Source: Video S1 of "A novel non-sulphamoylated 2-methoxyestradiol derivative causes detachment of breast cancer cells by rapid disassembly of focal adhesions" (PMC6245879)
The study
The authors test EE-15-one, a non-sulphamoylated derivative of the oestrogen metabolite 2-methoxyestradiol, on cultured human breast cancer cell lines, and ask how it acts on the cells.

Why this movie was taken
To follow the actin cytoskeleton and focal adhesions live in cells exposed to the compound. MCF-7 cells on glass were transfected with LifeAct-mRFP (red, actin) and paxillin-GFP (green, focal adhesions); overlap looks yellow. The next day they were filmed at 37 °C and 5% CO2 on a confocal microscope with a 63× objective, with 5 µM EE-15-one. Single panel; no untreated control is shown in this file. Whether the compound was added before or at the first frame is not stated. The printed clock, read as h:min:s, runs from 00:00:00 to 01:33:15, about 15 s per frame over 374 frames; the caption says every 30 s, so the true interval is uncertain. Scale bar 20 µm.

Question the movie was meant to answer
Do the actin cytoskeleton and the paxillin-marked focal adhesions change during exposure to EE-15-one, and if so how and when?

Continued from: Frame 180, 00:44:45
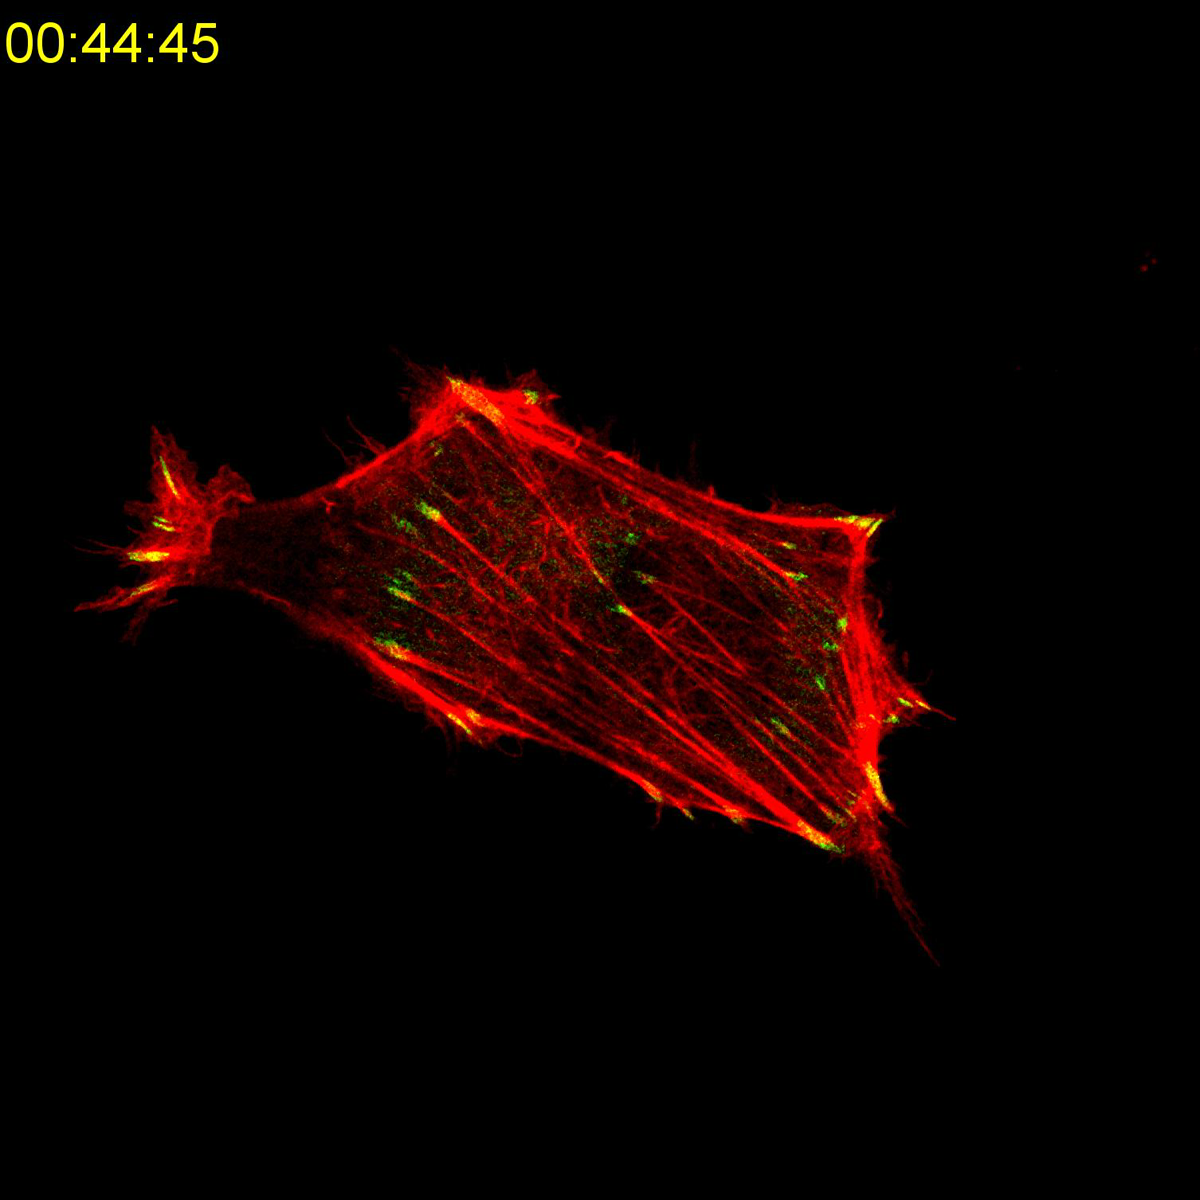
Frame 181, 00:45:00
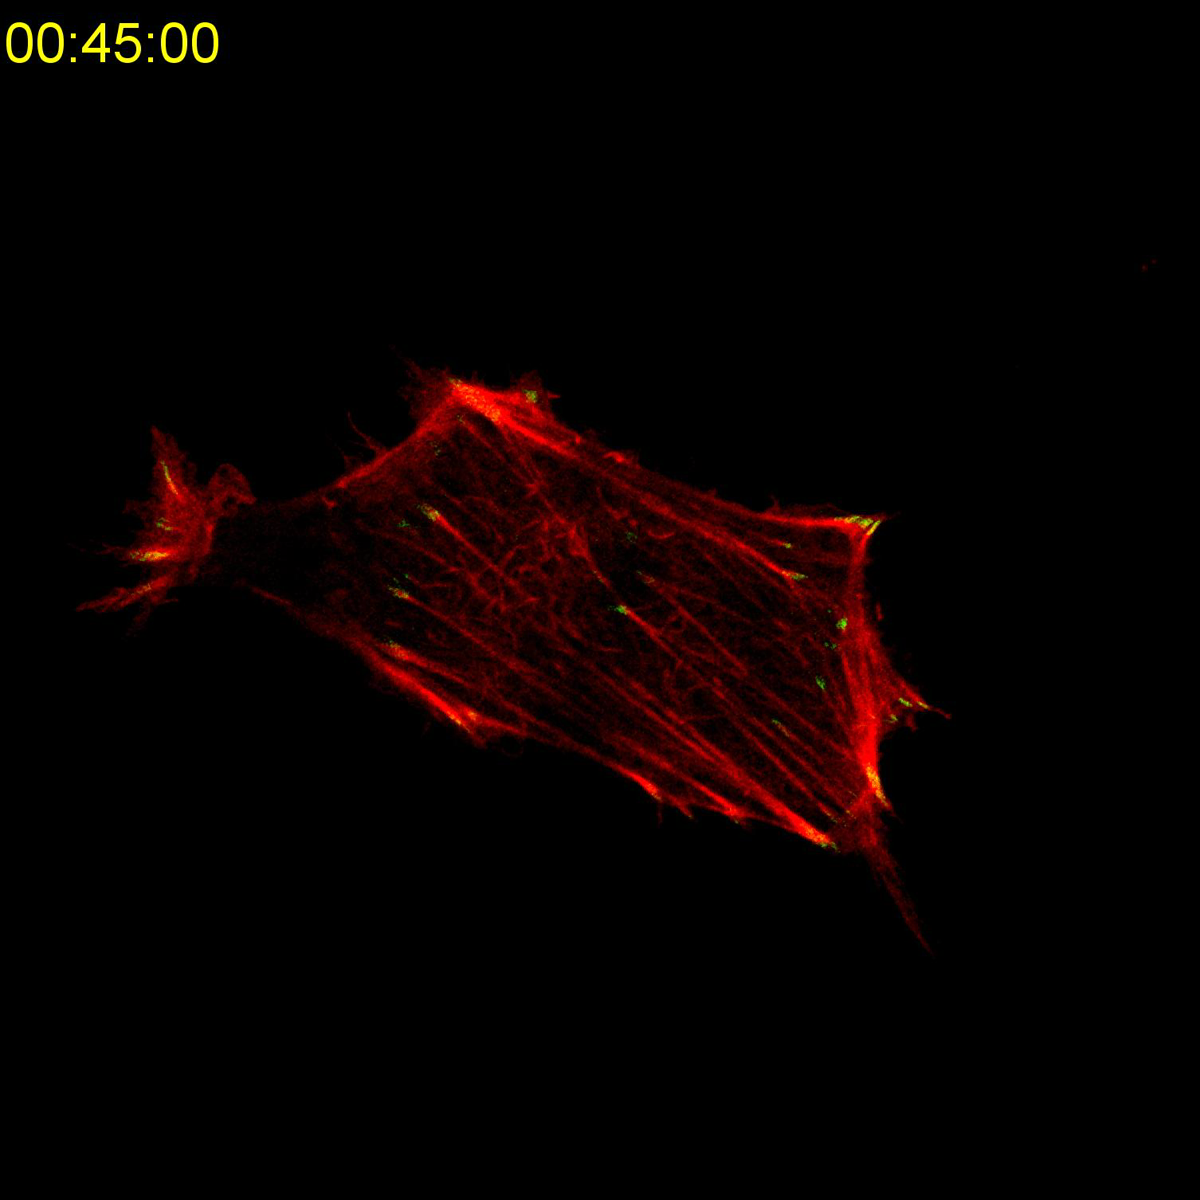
The cell's contractile and adhesive framework does not measurably change over these 15 seconds. The large corner plaques, the central plaque beneath the body and those along the tail-side margin keep their sites and fibre partners, so anchorage still balances pull. The recently formed protrusion above the tail also keeps its paxillin streaks, which supports its being anchored to the glass.

LifeAct and paxillin dim together across the cell and satellite, as at 00:23:00. Cell-wide adhesion disassembly would be unlikely to happen in one step while fibres keep their layout, so a detector or focus change is the better explanation. The weakest plaques and the diffuse, probably cytoplasmic paxillin fade most. The curved actin becomes relatively more distinct while the raised neck fades and the straight fibre leading to the central plaque becomes patchy. This suggests a section slightly closer to the glass, with the curved filaments basal, rather than fibre breakage. The tail's apparently shorter tip is equally ambiguous. No compound effect can be read from this step.

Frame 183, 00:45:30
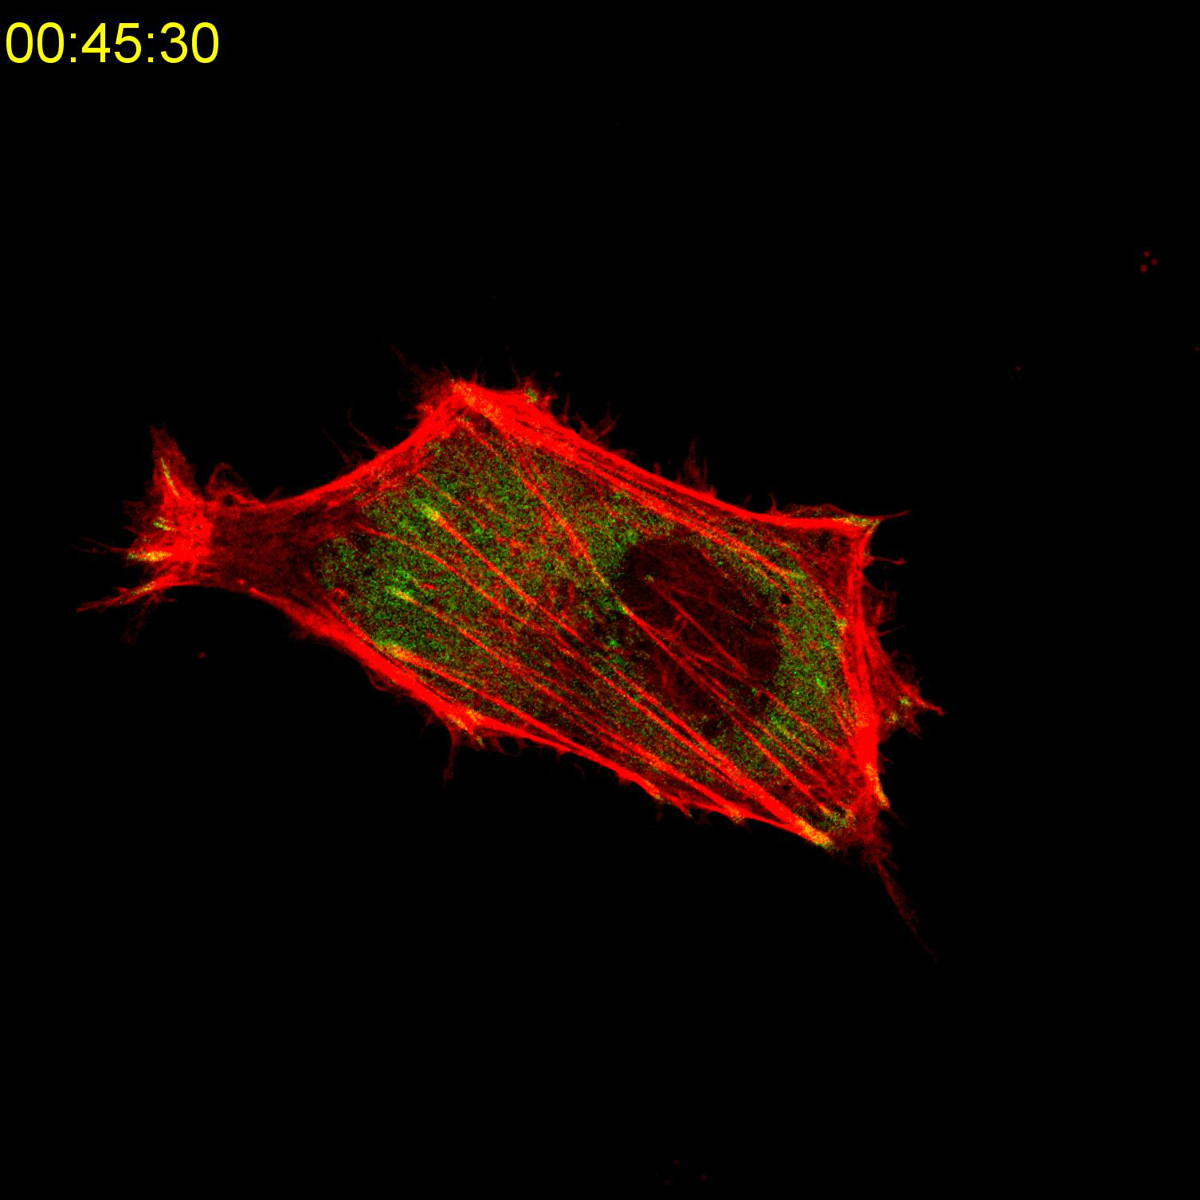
The cell most likely keeps its contractile framework, while the optical section jumps from its basal surface into its interior within the last 15 seconds. LifeAct and paxillin-GFP brighten abruptly, the plaques lose sharpness, and a dark oval that excludes both markers appears on the tail side, almost certainly the nucleus. The surrounding paxillin haze is therefore mainly the cytoplasmic pool, not protein shed from adhesions. Stress fibres keep their layout, some crossing the nuclear region, and the marginal bundles and filopodia that now stand out may simply lie above the glass.

The neck to the satellite, faint in the basal section, brightens about sevenfold, far more than the body, and its thick actin margins run without a break into the satellite. Most of the neck therefore lies raised off the glass, and the satellite is probably this cell's own anchored end.

The curved actin, sharpest alongside crisp plaques and now mostly lost, is confirmed as probably basal, and the dim frames were probably lower focal planes. No compound effect is shown.

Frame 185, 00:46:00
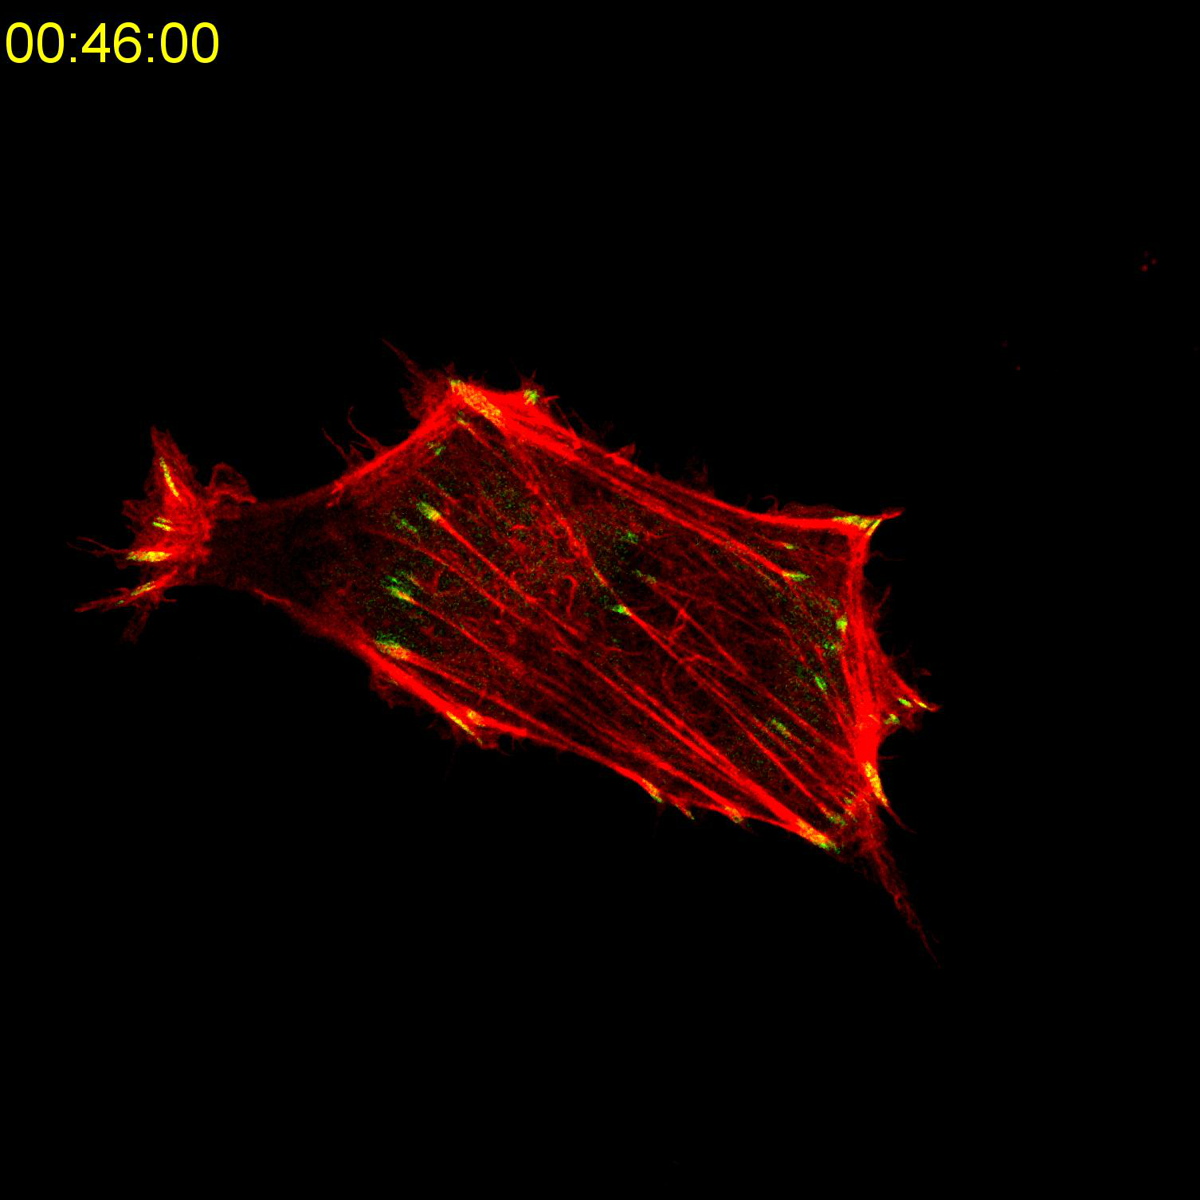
The cell's adhesions have come through the focus excursion intact. The optical section stays inside the cell for one more frame, then returns to the glass within about 15 seconds. Paxillin plaques reappear sharply at the corners, beneath the body and at the small anchored end, still capping the same stress fibres. Assembly of so many plaques at once is implausible, so they were most likely there throughout.

As the plaques sharpen, the nuclear shadow and most of the paxillin haze vanish, supporting a cytoplasmic pool above the adhesions. The short curved actin returns with them, strengthening the case that it is a basal network. The neck's margins and many edge filopodia fade, so they probably arch above the glass, whereas the tail strand brightens, as a retraction fibre on the substrate would.

The marginal bundles also thin with this refocus, which shows how strongly their apparent thickness depends on focal height. No compound effect is evident here.

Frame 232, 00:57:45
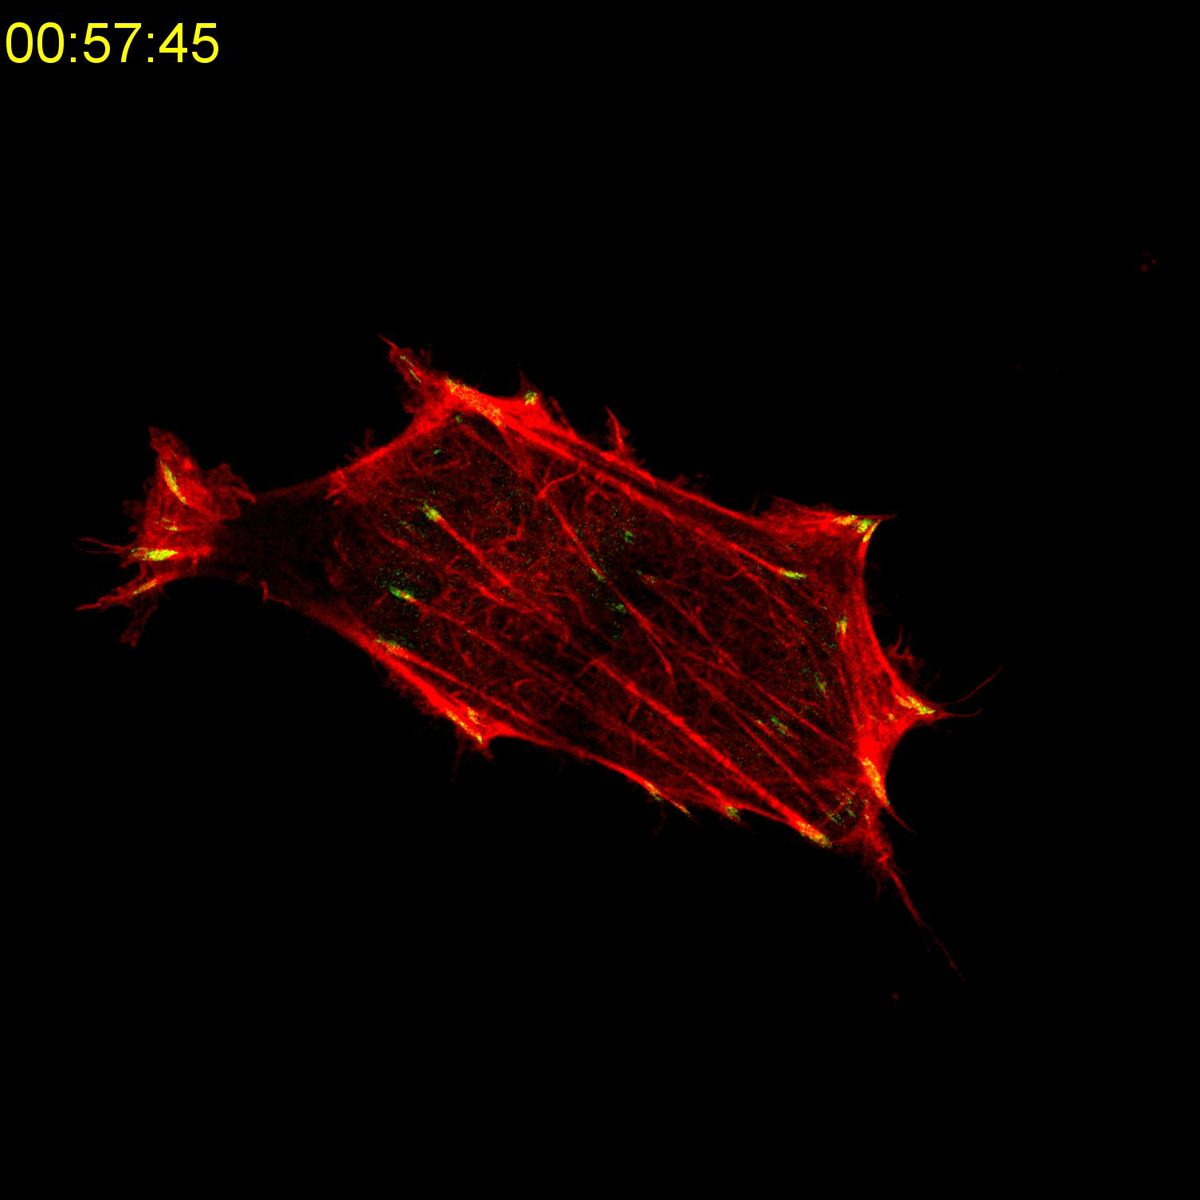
The cell is shifting its tension-bearing hold from the interior to its corners. Beneath the body, several stress fibres thin or become patchy over these 12 minutes, and the central plaque falls to about half its paxillin while some satellite-side plaques also weaken. The clearest change is in order: straight, parallel actin, dominant until now, gives way to short curved filaments between the thinning fibres, most obviously after about 00:53. The curved filaments may be new assembly or simply easier to see. The far corner and protrusion plaques stay bright, so bleaching alone does not explain the loss. A slightly lower focal plane could add to it early on, since the paxillin haze also falls.

Meanwhile the edge builds anchorage. The protrusion above the tail narrows to a point, its paxillin streaks merge into a stronger plaque, and the margin between it and the tail bows inward, as expected if the adhesion now carries tension. At the upper corner, the original large plaque dims by about 30%, while ruffling actin beyond it gathers into a pointed protrusion by about 00:53:45, with faint paxillin streaks from about 00:56. The outline barely shrinks, so this is redistribution rather than collapse. A compound effect is possible but unproven.

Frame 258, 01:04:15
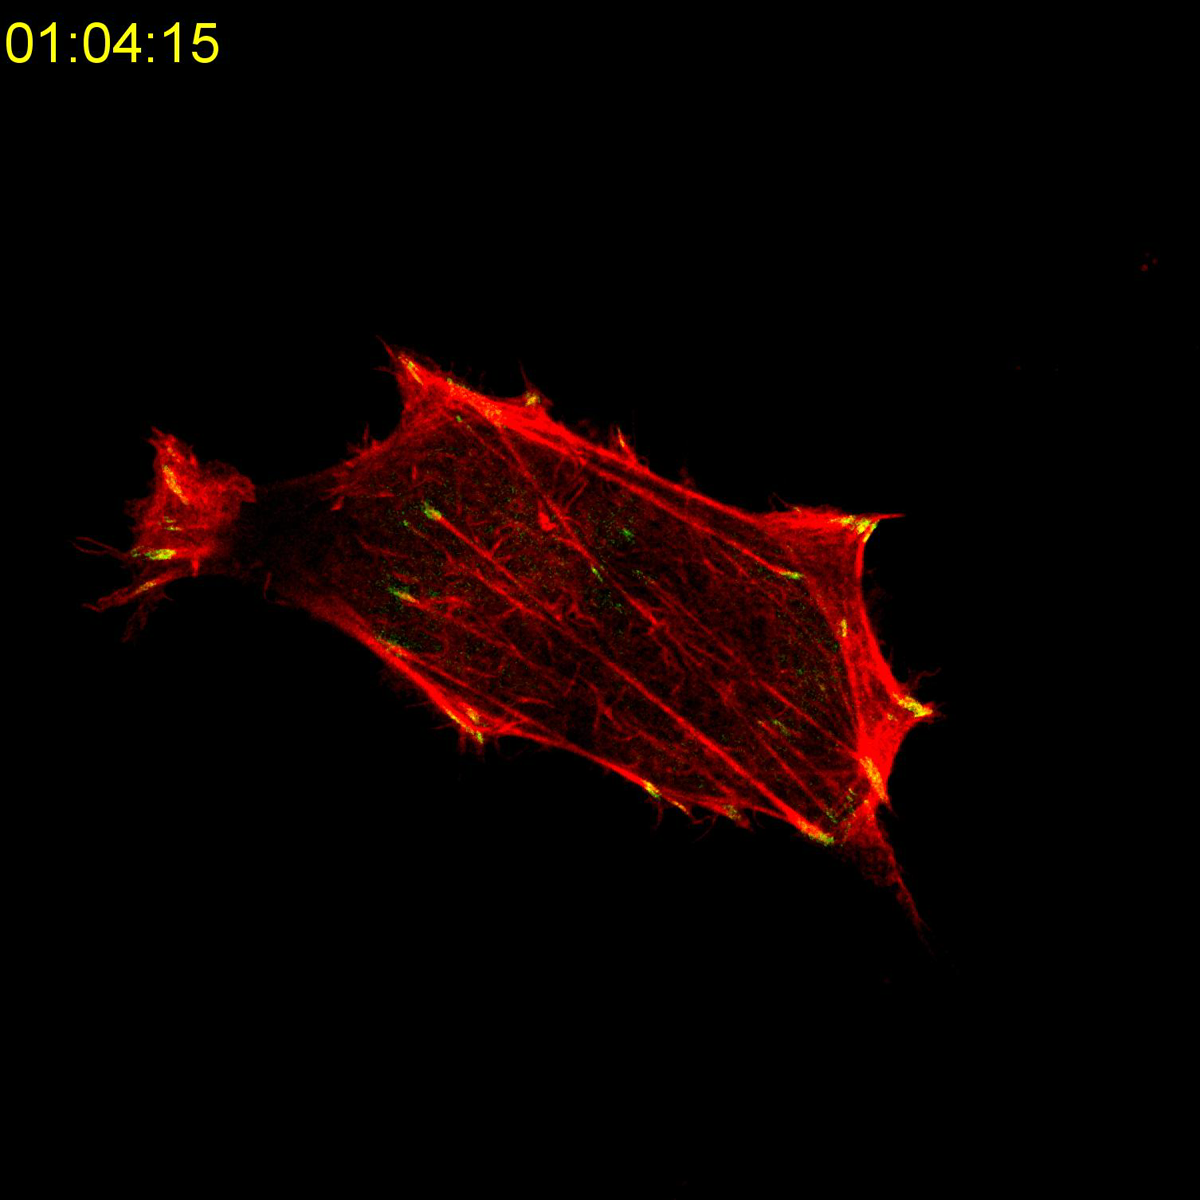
The cell is converting exploratory actin at its corners into anchorage while continuing to thin its interior stress fibres. At the upper corner, the new protrusion fills with bundled actin and its paxillin streaks about double in strength, while the original large plaque behind it keeps fading. The margin beside it curves inward, as expected if the young adhesion now bears tension. From about 01:00 a second new adhesion appears in a small spur on the upper margin between the two corners. Anchorage is therefore being replaced outward, not just lost.

Under the body, several fine parallel fibres fade, yet one long fibre now looks continuous from the satellite side to a large tail-side plaque. Neighbouring segments may have aligned and fused, concentrating load. The short curved filaments rearrange from minute to minute, so this network is dynamic rather than fixed debris.

The long filopodia on the protrusion above the tail withdraw by about 01:01, and the tail strand shortens by roughly 3–4 µm, with a faint remnant beyond it. Most remaining plaques stay in place, while weak inner ones fade. Contractility is being redistributed without collapse; the compound's role remains unproven.

